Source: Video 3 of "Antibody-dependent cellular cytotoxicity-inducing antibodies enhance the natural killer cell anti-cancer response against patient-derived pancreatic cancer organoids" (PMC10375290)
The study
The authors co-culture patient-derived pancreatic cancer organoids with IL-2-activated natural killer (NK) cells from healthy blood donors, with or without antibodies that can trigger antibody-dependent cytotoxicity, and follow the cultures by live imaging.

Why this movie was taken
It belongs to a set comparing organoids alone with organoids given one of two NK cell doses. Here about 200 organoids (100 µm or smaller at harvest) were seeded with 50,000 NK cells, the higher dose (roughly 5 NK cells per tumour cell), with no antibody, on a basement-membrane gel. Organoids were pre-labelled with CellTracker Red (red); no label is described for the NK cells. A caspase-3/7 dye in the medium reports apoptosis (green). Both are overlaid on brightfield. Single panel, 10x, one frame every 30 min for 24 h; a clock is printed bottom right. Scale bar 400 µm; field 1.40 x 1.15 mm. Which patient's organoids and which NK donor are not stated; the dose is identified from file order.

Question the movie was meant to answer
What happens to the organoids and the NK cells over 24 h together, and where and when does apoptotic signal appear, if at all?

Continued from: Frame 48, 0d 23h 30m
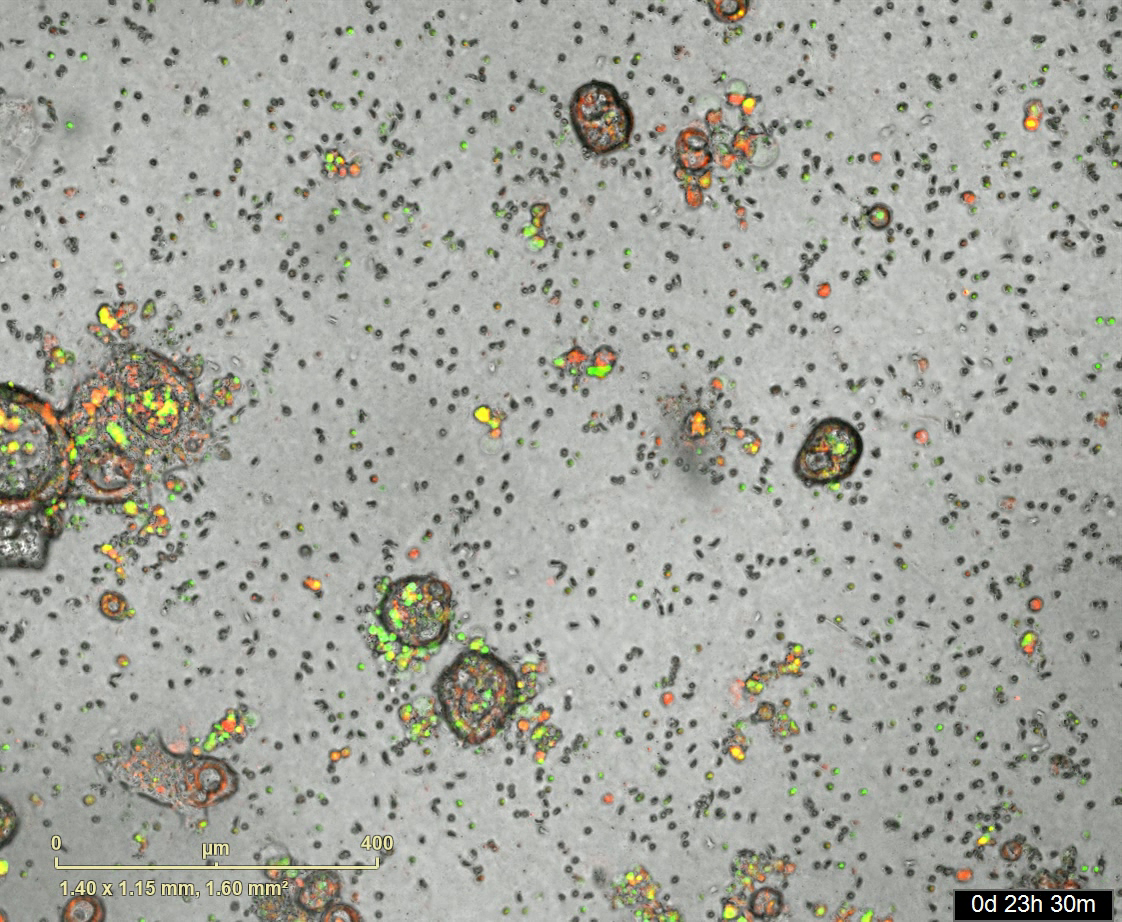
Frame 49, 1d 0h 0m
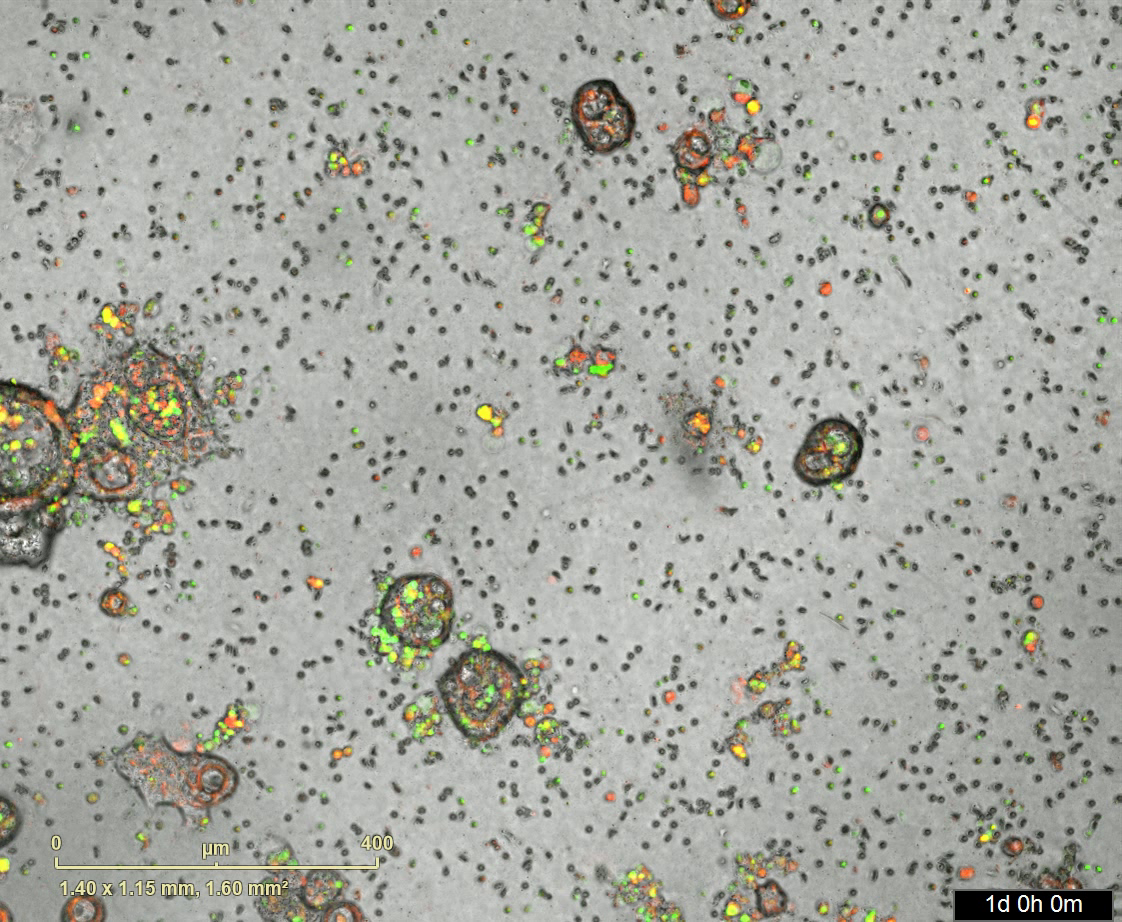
At 24 hours, surviving tumour epithelium is still changing shape around retained dead cells. The largest organoid keeps a dark edge along its upper right, now straighter and more angular than half an hour ago, and the contour around its caspase-3/7-positive core persists within a ragged, granular spread. The joined pale sheet and walled neighbour draw into sharper corners with inward-bowed edges around a rounded lumen, again fitting attached, contractile cells that still hold a sealed cavity.

The tiny walled organoid at upper right shrinks slightly and turns angular around its caspase-positive centre, with NK-sized cells nearby; its wall may be starting to fail, although a turn could look similar. The right-hand organoid keeps its rim and internal patch.

Unlabelled NK-sized cells still rearrange, some elongated, while a caspase-positive pair at the far right stays put, so many NK cells probably remain alive and motile. Apoptosis is patchy and killing incomplete; this culture alone cannot say how much of it the NK cells caused.

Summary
NK cells normally kill by delivering granzymes through perforin pores or engaging death receptors (PMC6092488); here no antibody assists them. At 0h organoid outlines were intact and caspase-3/7 signal lay mainly in scattered NK-sized bodies. A few NK-sized cells touched organoids by 1h, but most stayed dispersed throughout. From 3h small organoids loosened, and by 5h tumour cells positive for both CellTracker and caspase-3/7 were leaving the organoid near the top. Caspase-positive area roughly tripled between 2h and 12h, then levelled off. Some small organoids fragmented; others shed dying cells and kept a wall. The two-lobed organoid and its dense neighbour gathered dying bodies at their rims, while a cyst at the left edge and the right-hand organoid held them inside.

An organoid at lower left flattened with little caspase signal from 3h 30m and later joined its walled neighbour; the largest whole organoid spread into an angular sheet by 16h 30m. Both probably include living, contractile epithelium. A thin-walled cyst at the bottom edge widened early, then collapsed by 19h after a caspase-positive patch appeared in its wall.

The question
Apoptosis appears near baseline at 0h, in shed cells by 5h, in fragmenting small organoids from 6h 30m, and at rims and in enclosed cores through 24h. The companion movies help. Relative to CellTracker-positive area, caspase-positive area rises only from 0.15 to 0.22 in organoids alone, but from 0.27 to 0.62 at the lower NK dose and 0.37 to 0.69 here, reaching 0.66 by 12h against 0.47 at the lower dose. NK cells therefore probably add to the death and, at the higher dose, bring it earlier. This is one field per condition with different starting values, and dying NK cells contribute. About 90% of caspase-positive area carries CellTracker in organoids alone, but about 64% here at 24h, so many dye-poor bodies are probably dying NK cells, or tumour cells that lost dye. Individual killings cannot be assigned, and walled organoids survive.

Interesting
First, two organoids become angular sheets with inward-bowed edges (16h 30m, 24h). Organoids in the culture without NK cells also flatten into angular, inward-bowed shapes, so NK attack is not required; adhesion to the gel is a likelier trigger. I am fairly confident that the cells are alive. Actin and viability reporters with integrin or ROCK inhibition would test this.

Second, caspase-positive bodies collect outside walls that persist, near the top and on small rings, often after cells have bulged out. The same happens without NK cells, so extrusion alone can mimic external attack. Confidence is good where bodies carry CellTracker and low on the two-lobed organoid. Labelled NK cells and three-dimensional junction imaging would identify the bodies.

Third, NK-sized cells change behaviour. Clearly elongated ones rise from about 6% at 0h to about 15% late on, and those displaced more than 6 µm per half hour from about a third to about 60%. They may be polarising and adhering to the gel; the lower-dose culture also shows more elongation. I am fairly sure of the change, not its meaning. Tracking labelled NK cells with and without organoids would help.

